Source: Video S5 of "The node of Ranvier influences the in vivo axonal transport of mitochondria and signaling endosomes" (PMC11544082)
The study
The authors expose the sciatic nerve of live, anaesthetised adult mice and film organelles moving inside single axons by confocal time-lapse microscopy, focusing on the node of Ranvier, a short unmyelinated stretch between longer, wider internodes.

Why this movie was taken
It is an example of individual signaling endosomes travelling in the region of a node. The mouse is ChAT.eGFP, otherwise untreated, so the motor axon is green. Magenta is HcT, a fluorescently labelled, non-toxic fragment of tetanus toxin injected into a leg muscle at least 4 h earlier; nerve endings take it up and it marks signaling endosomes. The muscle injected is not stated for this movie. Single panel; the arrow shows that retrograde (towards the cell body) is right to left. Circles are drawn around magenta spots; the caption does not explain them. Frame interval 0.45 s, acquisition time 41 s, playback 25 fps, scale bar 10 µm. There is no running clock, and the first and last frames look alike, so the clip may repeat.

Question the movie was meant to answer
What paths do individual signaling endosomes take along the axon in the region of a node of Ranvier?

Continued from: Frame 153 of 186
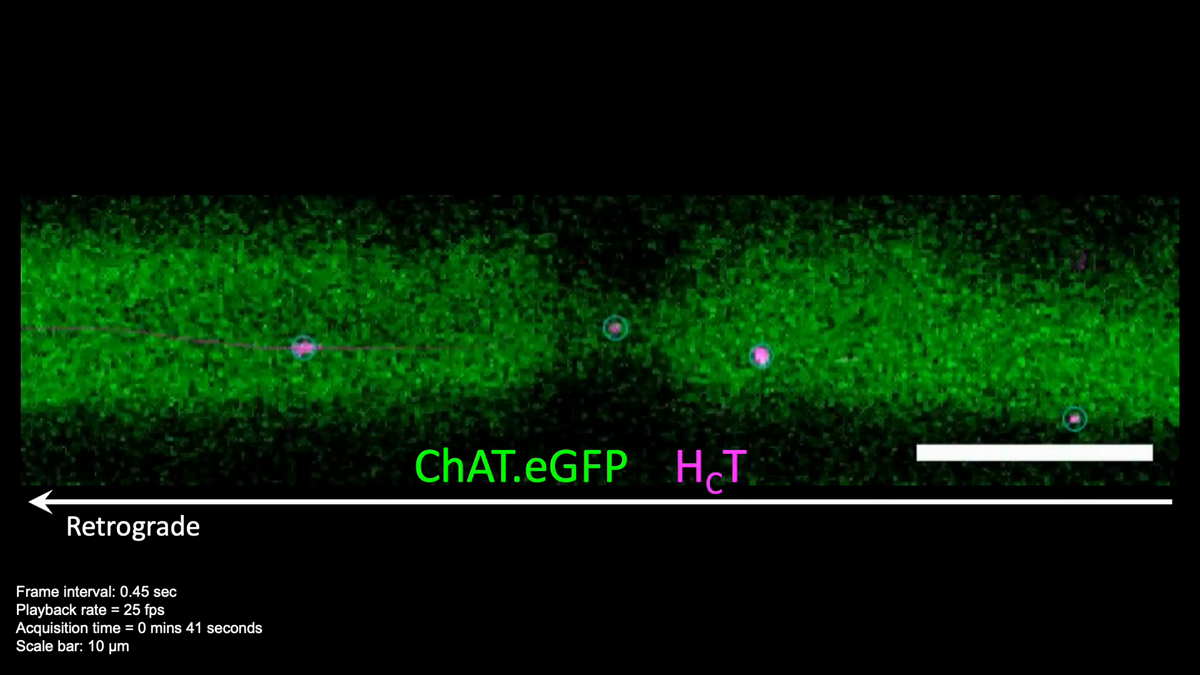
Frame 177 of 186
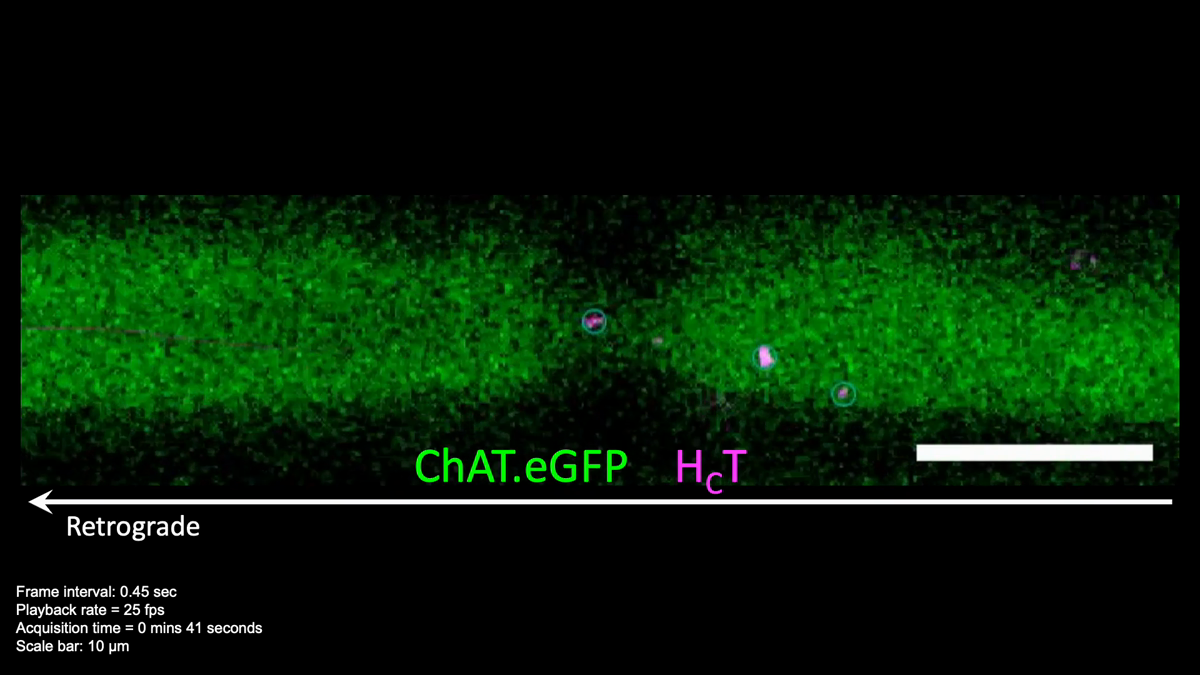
The node is now holding two signaling endosomes while transport runs freely on either side. The second carrier holds for about 1 s, advances about 1 µm, then stalls for roughly 3.6 s in the soma-side half of the neck, in the same general part where the first one slowed. The fainter core carrier passes the parked endosome, enters from the muscle side at about 2-2.5 µm/s and halts about 2.5 µm behind, nearer the muscle side. It has come almost straight through the internode core without a visible reversal. Repeated stopping in the neck strengthens the case for nodal hindrance, perhaps from crowded cytoskeleton or organelles; their separation argues against direct collision, and the two stopping points differ.

The first carrier runs out of the field at about 3.3 µm/s on average, drifting nearly 1 µm sideways, so its slow nodal phase was reversible.

The recent arrival on the muscle-side margin was indeed starting to move: it covers about 10 µm at an uneven 0.5-3.8 µm/s, shifting about 1 µm inward as the axon's border slopes. It had been pausing for only a few seconds, probably with dynein now re-engaged. The bright core endosome and the trailing one on the opposite margin stay parked.

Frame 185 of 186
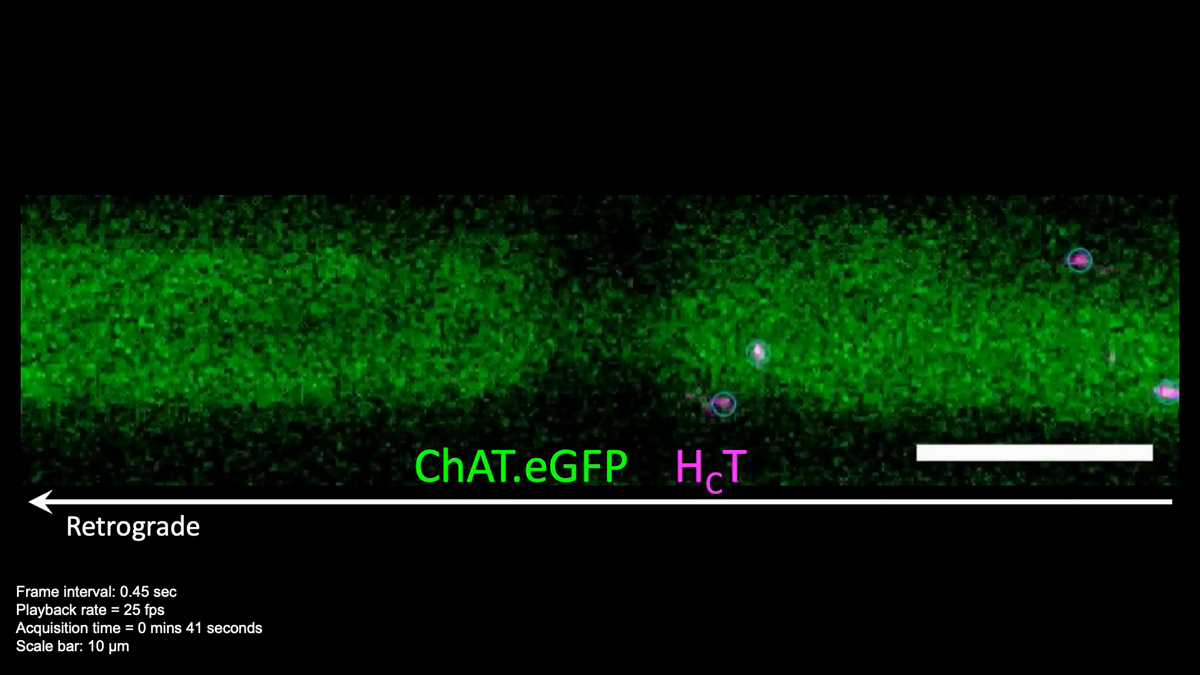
The node lets its second carrier creep onward: this signaling endosome resumes after the stall and gains about 1.3 µm at an uneven 1 µm/s. It reaches the soma-side border of the neck, close to where the first carrier was held, but is not seen fully entering the wider internode. The fainter HcT endosome behind it barely moves, so their gap grows by about 1 µm. Two slow passages through the same stretch suggest local hindrance, perhaps from crowded cytoskeleton or organelles, but do not exclude chance dynein pauses; an early faint carrier probably got through much faster. The runner on the muscle-side margin slows too, advancing only about 0.5 µm as it dims, so slowing is not exclusive to the node. The trailing endosome on the opposite margin is still parked where it began.

On the last image, both nodal endosomes vanish at once and carriers reappear in their opening positions: the clip has restarted, so this is not transport. Over the recording, the tracked endosomes took different routes (margin, looping detour or straight core) but converged within the constriction.

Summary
Motor nerve terminals take up HcT into signaling endosomes, which, from other work, dynein carries along axonal microtubules to the cell body. Here individual carriers ran, paused and occasionally reversed independently. Times assume paired images, 0.45 s per pair. In the first 5.5 s a faint endosome ran through the muscle-side core at about 3.3 µm/s to the node's mouth; it was probably the one that appeared on the soma side at about 10 s. By then another was running along the muscle-side margin while its neighbour stayed parked. It reached the node's edge by 13.5 s, looped back through the core by 19 s, and entered the neck by about 20.5 s. It slowed from 2-2.5 to about 0.9 µm/s, paused near the soma-side border at about 25 s, emerged by 28 s and later ran at over 3 µm/s. A second tracked carrier came straight through the core, backed out of the node's mouth at about 33 s, re-entered by 34 s, stalled, and reached the far border by 41 s. A fainter third, also from the core, stopped in the neck. The clip then restarted.

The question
The movie answers this partly. Endosomes take different routes in the wide muscle-side internode, then converge on a nearly straight, near-midline path through the node. One followed the margin (frames 44-60), looped into the core (60-84), crossed (84-125) and continued along the soma-side core (125-169), drifting sideways. Another stayed in the core, reversed at the mouth (145-149) and passed through most of the neck (149-183). A faint third ran through the core (131-163) into the neck. Only one crossing was followed completely; the second was not seen fully entering the soma-side internode, and the early faint carrier's crossing (about 26-46) is inferred from sightings on either side. The single optical plane hides depth, and microtubules are unlabelled, so shared or separate tracks remain unknown.

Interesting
1. Two carriers entered the neck fast, then slowed in its soma-side half; the first regained speed only about 2 µm beyond. Crowded cytoskeleton or organelles there could hinder transport. But the early faint carrier, if it is the same one, averaged about 2.4 µm/s across the node, and pauses also occurred in internodes. Moderately sure of the slowing, unsure of the cause. Test: map speed and pausing across many nodes, with paranodes and neurofilaments labelled.

2. Both of these carriers reversed near the muscle-side mouth, by nearly 3 and about 1.2 µm, and another backed up about 1.6 µm deep in the soma-side internode. This could be kinesin-dynein competition or a search for a passable microtubule. Fairly sure of the reversals; they are not confined to the node. Test: compare reversal rates at mouth and mid-internode, image microtubules, and acutely inhibit kinesin.

3. A bright core endosome just before the node and one on the internode margin stayed parked throughout, though others passed both. A different carrier, arriving late on the opposite margin, paused for about 2 s and then ran 10 µm. Long parking may be regulated anchoring or local signaling; for the margin one, HcT outside this axon is also possible. Confident of the parking; function is a guess. Test: longer 3D imaging with dynein, mitochondrial and activated-receptor markers.

